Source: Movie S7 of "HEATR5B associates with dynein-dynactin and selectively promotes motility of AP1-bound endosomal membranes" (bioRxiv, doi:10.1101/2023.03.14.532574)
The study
The authors look for proteins that work with the motor dynein and its partner dynactin, and test how one of them, HEATR5B (Heatr5 in flies), relates to membranes carrying the clathrin adaptor AP1, in human cells and Drosophila embryos.

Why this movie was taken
It tests the contribution of microtubules. A wild-type Drosophila blastoderm embryo was injected with colcemid, a microtubule-targeting drug that UV light inactivates, then 2 min later with anti-AP1γ antibody bound to Alexa555 secondary antibody, at the junction of yolk and basal cytoplasm. Single greyscale panel: bright signal is the AP1γ antibody conjugate. Spinning disk, 60x objective, 1 frame per s. The movie covers 600 s before a 10 s UV pulse and 375 s after; filming resumed 60 s after the pulse. 'UV' marks the exposure, 1 min 5 s into playback. Related movies have apical at the top; this caption does not state orientation. Scale not given.

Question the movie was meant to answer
How does the AP1γ antibody signal behave in the colcemid-treated embryo, before and after UV exposure?

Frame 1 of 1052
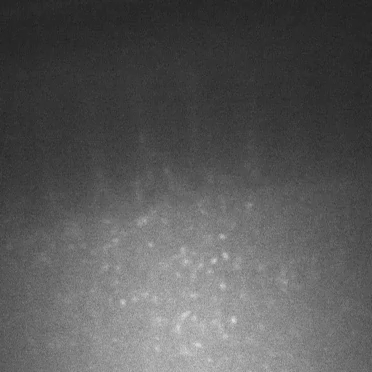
The Drosophila blastoderm embryo is a shared layer of cytoplasm around a central yolk, with nuclei lined up beneath the plasma membrane. In untreated embryos, centrosomes apical to the nuclei anchor microtubule minus ends, while plus ends extend basally toward the yolk. Dynein walks toward minus ends and so carries cargo apically. AP1 is a clathrin adaptor that sorts cargo on trans-Golgi and endosomal membranes, and the injected antibody should mark membranes bearing its γ subunit. Colcemid binds tubulin and blocks polymerization; UV inactivates it, so microtubules can regrow. The test is whether AP1 membranes need these tracks to leave the injection region.

Here, most AP1γ signal remains on what is probably the basal, yolk-facing side, judging from the injection site and related movies. It appears as diffuse haze, probably unbound or cytosolic conjugate, with scattered puncta that are likely labelled membranes or antibody-clustered groups of them. One short, curved element could be a tubule or adjoining puncta. Beyond the haze, the presumed nuclear and apical zone is dim, with only faint streaks that may be cytoplasm between nuclei, and no apical accumulation. That fits lost transport, but equally a recent injection; a single frame cannot show motility.

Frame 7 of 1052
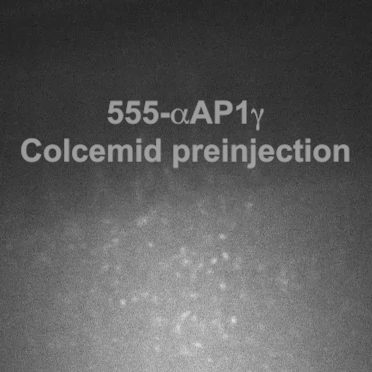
The AP1γ-labelled membranes show no detectable change here. Every punctum, the short curved element and the edge of the basal haze keep the same place and brightness while the title naming the antibody and colcemid pretreatment fades in. This is probably the first image held still under the title, because even freely diffusing puncta in living cytoplasm would be expected to jitter over several seconds, and the movie has more frames than the 975 s of filming at one per second would supply.

The stillness therefore cannot be read as colcemid stopping transport. The test has to wait for running footage: without microtubules, the membranes should at most jiggle or drift, whereas surviving tracks would allow sustained, directed runs toward the apical side by dynein.

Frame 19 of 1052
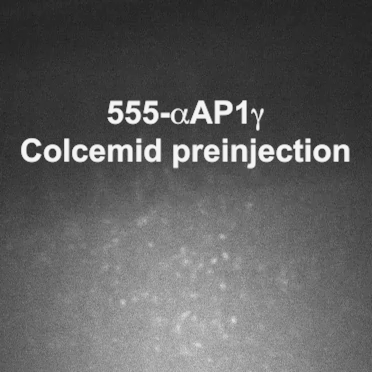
The AP1γ-labelled membranes again show no change: each punctum, the short curved element and the haze around them keep their positions and brightness while only the title brightens. Even the fine grain of the background appears to repeat, which supports the earlier suspicion that one image is being held under the title, since detector noise would differ between separate exposures. No biological time has probably passed, so this interval says nothing about whether colcemid has stopped dynein-driven transport.

What it does provide is a fixed starting distribution, with labelled membranes concentrated on the presumed basal, yolk-facing side and none evidently gathered apically. Later frames can be compared with this pattern to see whether the membranes stay near the injected pool before UV, and whether any begin sustained apical movement once the drug is inactivated.

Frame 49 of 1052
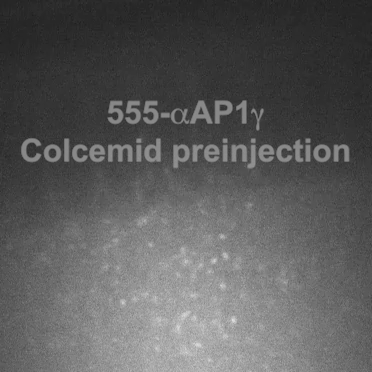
The AP1γ-labelled membranes remain exactly where they were: the puncta, the short curved element and the surrounding haze all match the previous frame while the title fades out. This again fits a single image held under the title, so the interval covers no real time in the embryo and gives no evidence about colcemid's effect on dynein transport.

The timing supports this. If playback is 10 frames per second, the UV mark at 1 min 5 s falls near frame 650, which is the 600 s of pre-UV filming plus about 50 title frames. Live footage should therefore start almost immediately. The labelled membranes then have about ten minutes without drug inactivation in which to show either confined jiggling, as expected if their tracks are gone, or directed runs out of the presumed basal pool, which would point to surviving microtubules.

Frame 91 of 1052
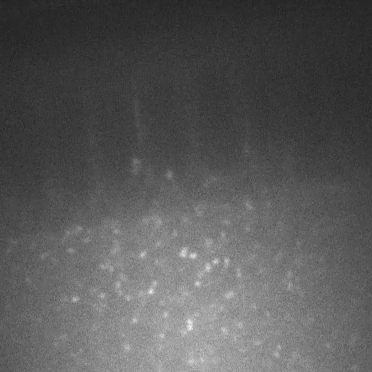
The AP1γ-labelled membranes are now being filmed live, and over about 40 s they mostly jitter and regroup within the basal pool instead of leaving it. A small chain of puncta near its centre stays close to its original place, and the edge of the haze barely moves. This is what is expected if colcemid has removed the tracks dynein needs, although frames several seconds apart could miss short runs.

The puncta become more numerous and brighter, probably because conjugate is still binding AP1 or its bivalent antibodies are clustering membranes, though focus could contribute. The curved element passed through a ring-like group and now gives way to a compact bright pair, favouring adjoining puncta over a stable tubule.

A few weak puncta sit at the base of the presumed nuclear layer, with faint streaks above them, probably label in cytoplasm between nuclei. These hover near the same sites without sustained apical progress, and no apical accumulation appears.

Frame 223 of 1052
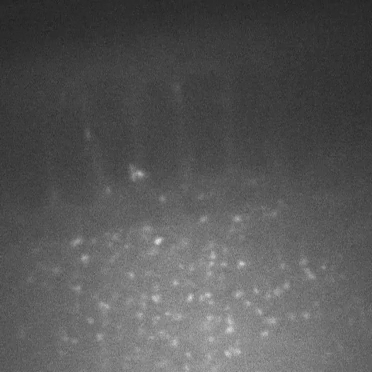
Most AP1γ-labelled membranes stay in the basal pool for roughly another two minutes, as expected if colcemid has removed most of the tracks dynein needs, but a few brief apical moves show that transport is not wholly abolished. A curved chain of puncta in the pool keeps its place for most of the interval and only then loosens, as expected for slow diffusion or cytoplasmic drift.

One punctum behaves differently. About 10 s into the interval it leaves the upper edge of the pool, reaches the lower nuclear layer within roughly 12 s, hovers, then slips back to the nuclear base and joins the puncta there. This cluster then brightens and pivots without net rise, so its members probably adhere, perhaps through the bivalent antibodies. A motor on a surviving microtubule could explain the rise, and its loss the slip back.

The nuclei now stand out as dark ovals that exclude the conjugate, supporting the view that the streaks are cytoplasm between them. Label in one channel climbs in steps, falls back by a similar amount and starts to rise again. In another, a faint spot climbs to near the nuclear tops in about 6 s, though its route from below is not visible. Nothing builds up apically.

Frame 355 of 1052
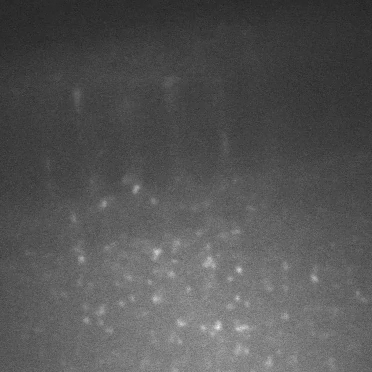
An AP1γ-labelled membrane now makes a fast, directed apical run even though colcemid is still active. About half a minute into this interval of roughly two minutes, a bright elongated punctum leaves the top of the basal pool, enters a channel between nuclei and climbs past their full height to near the nuclear tops in about 16 s, while neighbouring puncta barely move. It dims on the way and then hovers there as a faint patch. Bulk flow would have carried the neighbours too, so a dynein-like motor on a microtubule that escaped colcemid is the likeliest explanation, though neither is visible.

This run is a rare exception, and most membranes remain in the pool. Puncta at the nuclear base and upper edge of the pool shift slightly basally together, while deeper ones move less. That shared motion suggests cytoplasmic flow or tissue movement, perhaps nuclei lengthening. The chain in the pool's centre tightens into a compact cluster, possibly through adhesion by bivalent antibodies.

Label in another channel rises slowly and then lingers near the nuclear tops, while label in a channel on the other side drifts basally. At the flank, faint label repeatedly climbs into the lower nuclear layer and falls back. Net apical arrival is still tiny beside the retained pool.

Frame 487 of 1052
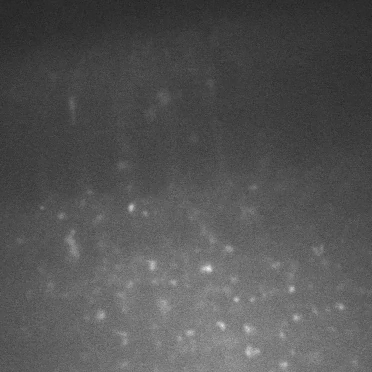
Most AP1γ-labelled membranes stay in the basal pool for another two minutes or so, still before UV, but one makes a second fast apical run. Some 100 s into the interval a faint elongated punctum leaves the nuclear base, climbs a channel to near the nuclear tops in about 14 s, and stays beside label already there. Its neighbours do not move with it, so it again suggests a motor on one of a few microtubules that survived colcemid.

Other motion is slower. The brightest punctum at the nuclear base and its small companion sink together into the pool, the central clusters sink less, and a cluster at the pool's flank rises slowly. Such opposing drifts probably reflect cytoplasmic circulation, though focus drift could add to them. Label already between the nuclei sinks and partly returns in two channels, climbs in a third, and at the flank drops back into the pool, so there is little net apical gain. Late on, a faint patch rises a short way from the nuclear base.

Clusters also remodel: puncta to one side join into an elongated element, while another cluster spreads into a ring-like group and fades. Antibody-driven adhesion is therefore probably only part of the story; some groupings loosen or leave focus.

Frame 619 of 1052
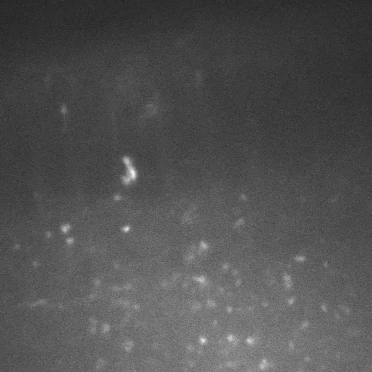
Most AP1γ-labelled membranes still stay in the basal pool over the last two minutes or so before UV, but one large cluster makes repeated apical moves. It begins as a dim patch in the middle of the pool. About 12 s into the interval it starts to run apically, sharpening and brightening as it rises to the upper pool in roughly 15 s, past neighbours that hardly move. There, as a bright hook of joined puncta, it stalls for about 40 s. It then jumps to the nuclear base, pauses again, and climbs into the lower nuclear layer, stretching along the apical-basal axis.

Runs broken by pauses while neighbours stay put, and while the bright punctum and companion it passes keep sinking, are hard to explain by bulk flow. They fit a few dynein motors on microtubules that escaped colcemid, though neither is visible. A much fainter spot also climbs through the upper half of the nuclear layer in a neighbouring channel late on and merges with a patch near the nuclear tops.

The faint patch that had entered a channel sinks back to the nuclear base. The elongated element splits into two puncta that stay near one another, favouring loose adhesion over a stable tubule.

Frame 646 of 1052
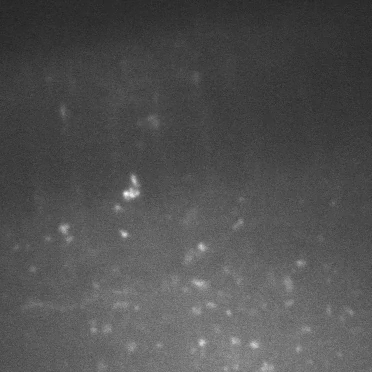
The large AP1γ-labelled cluster fails to hold its apical gain in these last seconds before UV, so its earlier climb was a brief excursion rather than sustained export. It slides basally out of the lower nuclear layer, fastest in the first 15 s or so and then more slowly. Its leading tip drops further than its base, so the stretched hook collapses into a short stalk on a compact bar. This would fit a pulling force being lost, perhaps as dynein detaches or a residual microtubule disappears, but neither is visible here.

Flow may contribute, because the small punctum just below also sinks, though less than the cluster. A faint patch higher between the nuclei first sinks and then climbs partly back while the cluster keeps falling, and the punctum and companion to one side barely sink. One shared current therefore does not account for all of this, nor does it explain the earlier rise past near-stationary neighbours. The rest of the basal pool mostly stays put, leaving a clear baseline for testing whether drug inactivation makes directed apical runs common.

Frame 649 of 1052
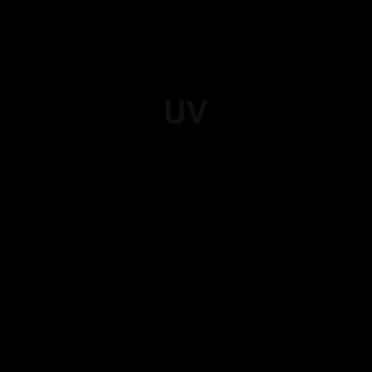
The embryo now reaches the 10 s UV pulse that should inactivate colcemid, but the labelled membranes cannot be seen, because the image gives way to a UV marker. In the last second or two filmed under the drug, the large AP1γ-labelled cluster sinks slightly further basally while most of the pool stays put. The pre-UV record thus ends with most label still basal and only a handful of brief apical runs in about 600 s.

From other work, UV converts colcemid into photoproducts that no longer bind tubulin effectively, so polymerization can resume. Here, microtubules would probably regrow from the apical centrosomes, with plus ends extending basally until they reach the pool and give dynein a route back. At typical growth rates of several micrometres per minute or more, much of this could happen during the unfilmed 60 s after the pulse. The first runs may therefore be missed, and single puncta cannot be matched confidently across the gap. Because a few runs already occurred under the drug, the key evidence of recovery would be a large increase in how often membranes run apically.

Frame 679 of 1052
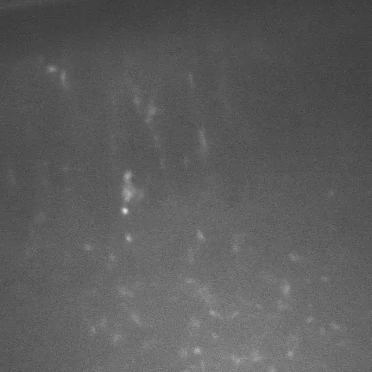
AP1γ-labelled membranes have begun to leave the basal pool by the time filming resumes, as expected if UV inactivation of colcemid has let microtubules regrow. About 70 s separate this view from the last one under the drug. The deepest part of the pool now shows little more than half as many distinct puncta as before. The channels between nuclei hold a modest increase, with several patches lined up along the apical-basal axis and a bright pair near the nuclear tops, a zone that held only faint label before UV.

Any journey fell in the unfilmed gap, so its speed and direction are inferred. Elongated label could be membranes moving during the exposure, tubules, or clusters squeezed between nuclei. A change of focus, bleaching or display contrast across the gap could also contribute, because the background is brighter over the nuclear layer.

A bright stack with puncta beneath it sits at the nuclear base, where the earlier large cluster was, and may include it. Puncta in the pool are reduced but not gone, so any export is partial. Frequent apical runs in the coming footage would distinguish motor transport from redistribution during the gap.

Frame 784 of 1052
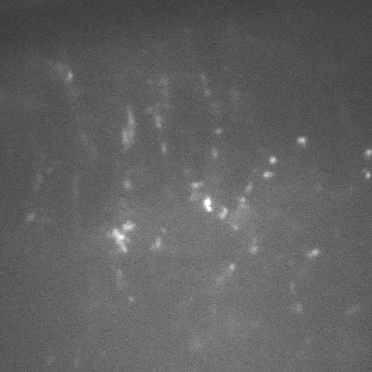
AP1γ-labelled membranes now run apically in large numbers, as expected if microtubules have regrown after colcemid inactivation and given dynein its tracks back. In this 105 s, about fifty tracked puncta make fast apical runs and only about two make comparable basal ones, whereas the whole ten minutes under colcemid gave around ten. Runs are already under way in the first seconds. Bright puncta dash up to the nuclear base on one side and gather there, while others pass them and enter the channels. Neighbours start, stop and overtake one another, so bulk flow or a focus shift alone cannot explain this.

The deep pool loses most of its puncta while its haze persists, and the nuclear layer comes to hold about twice as many. Many arrivals stop at the nuclear base. One group rises from the pool within about 35 s, then gathers into a compact cluster and stalls below the older stack. In the last 17 s or so much of that stack stretches and climbs into its channel, leaving a small punctum behind. Clusters probably pause there because the channels are narrow, or because opposing motors compete. Label near the nuclear tops gains only a few faint puncta. Microtubules and motors are unlabelled.

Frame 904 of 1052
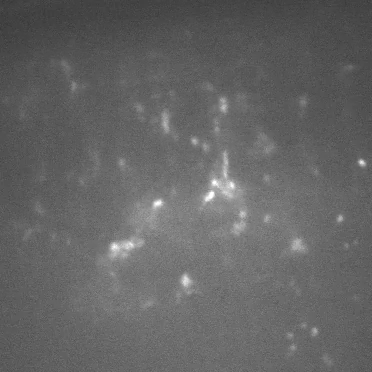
The AP1γ-labelled membranes keep running apically, mostly through particular channels between nuclei, as expected if regrown microtubules funnel dynein cargo into them. In the central channel a punctum rises quickly early on, then slows and hovers in the upper part. A cluster climbs from the deepest pool for about 40 s, then stalls well below the nuclei. Later a bright punctum leaves the level of that cluster and climbs to beside the central channel. In a channel to one side, a faint patch rises to the upper nuclear layer in about 20 s and stays.

Below the central channel, clusters at the nuclear base gather from both sides. In the last 40–50 s one tapers into a thin, straight, partly beaded process running into the channel, its base still attached to the cluster. Motors pulling apically against adhesion or drag at the bottleneck would explain this, whether the process is a tubule or a file of puncta.

Apical runs still outnumber basal ones by about four or five to one, but less strongly than just after UV. The stack that had climbed into the neighbouring channel slides basally and fades, and the large cluster below it persists without net rise. Kinesin, flow or lost attachment could account for such reversals. Apical accumulation remains slight.

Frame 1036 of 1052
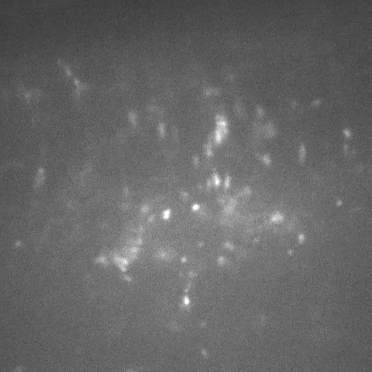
AP1γ-labelled membranes now climb the central channel as a stream, continuing the transport that resumed after UV, presumably by dynein on regrown microtubules. In the first 45–65 s the clusters at its base break into a file of puncta. A bright group reaches mid-channel, then stretches along the channel and hovers for the last minute. The earlier process was therefore probably part of this streaming, though a tubule that broke up remains possible.

More membranes replace those that leave. The stalled deep cluster edges apically after about 45 s, then loosens and fades. Beneath it, two puncta rise in turn out of the deepest pool, each within about 20 s, and stop at nearly the same level. Later, puncta form a slanting file between them and the channel, perhaps along a microtubule track, leaving a thin, beaded tail. The large side cluster also ends with an arm reaching apically.

Recovery stays partial: a bright punctum between these clusters sinks and only partly returns, and the nuclear tops gain little label. Large antibody-linked clusters may jam between nuclei or be held by opposing motors. Apical runs remain about six times as common as basal ones and far commoner than under colcemid, which supports microtubule dependence but does not itself identify the motor.

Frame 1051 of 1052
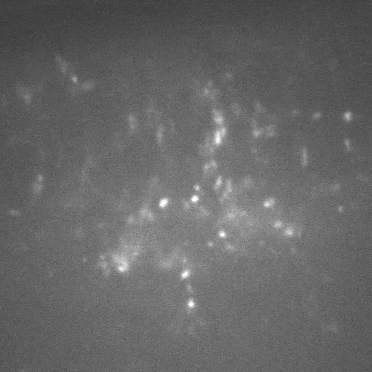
In the movie's last 15 s or so, individual AP1γ-labelled membranes are still making motor-like apical runs, at about the same rate as in the preceding two minutes, so the transport restored after UV is being maintained. In the pool, one punctum runs apically past a near-stationary neighbour, mostly in the first 7–10 s, then stalls and brightens. Another climbs steadily through the nuclear layer to a patch beside the central channel. Bulk flow would carry neighbours together.

Traffic is not one-way: a faint punctum left of the central channel sinks basally toward a bright one that creeps upward. Dynein probably drives the rises, while kinesin, detachment or local flow could explain the descent.

The file in the central channel fills its gap, but its bright group still hovers. The large side cluster stays put and its apical arm fades, weakening the hint that it was beginning export. A second bright punctum appears at the top of the deep beaded tail, arrival path unseen. Recovery thus remains partial, with little accumulation near the nuclear tops; the motors remain inferred.

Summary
In the blastoderm embryo, microtubules normally give dynein an apical route between nuclei for AP1-bearing membranes. Colcemid blocks tubulin polymerization; UV inactivates it. For about 600 s under the drug, AP1γ-labelled membranes jittered, clustered and drifted together, mostly within the presumed basal pool. Transport was not wholly abolished: single puncta ran to the nuclear tops in about 15 s at roughly 200 s and 405 s, and one large cluster ran up through the pool at about 450 s, paused, climbed into the lower nuclear layer and sank back from about 570 s. When filming resumed 60 s after the pulse, the deep pool already held little more than half its puncta. Over the next 105 s about fifty tracked puncta ran apically and only about two basally, and by about 165 s after UV the deep pool had lost most puncta while clusters gathered at the nuclear base. From about 240 s a thin process entered the central channel, and by about 420 s puncta streamed along it; runs continued to the end. Recovery stayed partial: large clusters stalled, some membranes moved basally, and the nuclear tops gained little. Microtubules and motors were unlabelled, so their roles are inferred.

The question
With colcemid, the AP1γ signal mostly stays basal (frames 91–649), with only rare apical runs (about 101–113, 251–267, 455–469, 499–515 and 557–617). After UV, apical runs become roughly 25 times more frequent for the same tracking time, and about eight times as common as basal ones. They begin as soon as filming resumes (679–784) and continue to the end. That rate resembles the one in the paper's companion movie of embryos given a control antibody; with a dynein-blocking antibody, runs there are almost absent, as under colcemid here. The movie thus clearly shows that directed apical motion returns after UV, and supports microtubule dependence. As a causal test it answers only partly: it follows one embryo, has no UV-only or no-UV control, misses the first 60 s, and shows neither microtubules nor dynein. Elapsed time or focus could contribute, though puncta running past stationary neighbours argue against flow alone.

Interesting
1. The few fast runs before UV, including the large cluster's (about frames 499–617), could mean that some drug-resistant microtubules remained. Confidence is moderate, because neighbours stayed put, but no track is visible. Imaging labelled microtubules in colcemid, with dynein inhibited, would test this.

2. After UV, clusters collect at the nuclear base and stall (784–1051). The channels could be a size bottleneck, or opposing motors could balance. I am fairly confident of the stalling but not its cause. Comparing monovalent Fab or AP1-GFP with the bivalent conjugate would test clustering by size; inhibiting kinesin-1 would test opposition.

3. The thin, beaded process entering the central channel, followed by a file of puncta (about 860–1036), could be a membrane tubule drawn out by motors and breaking up, or separate membranes sharing a track. Confidence is low to moderate. A membrane marker with faster super-resolution imaging, or correlative electron microscopy, would distinguish them.

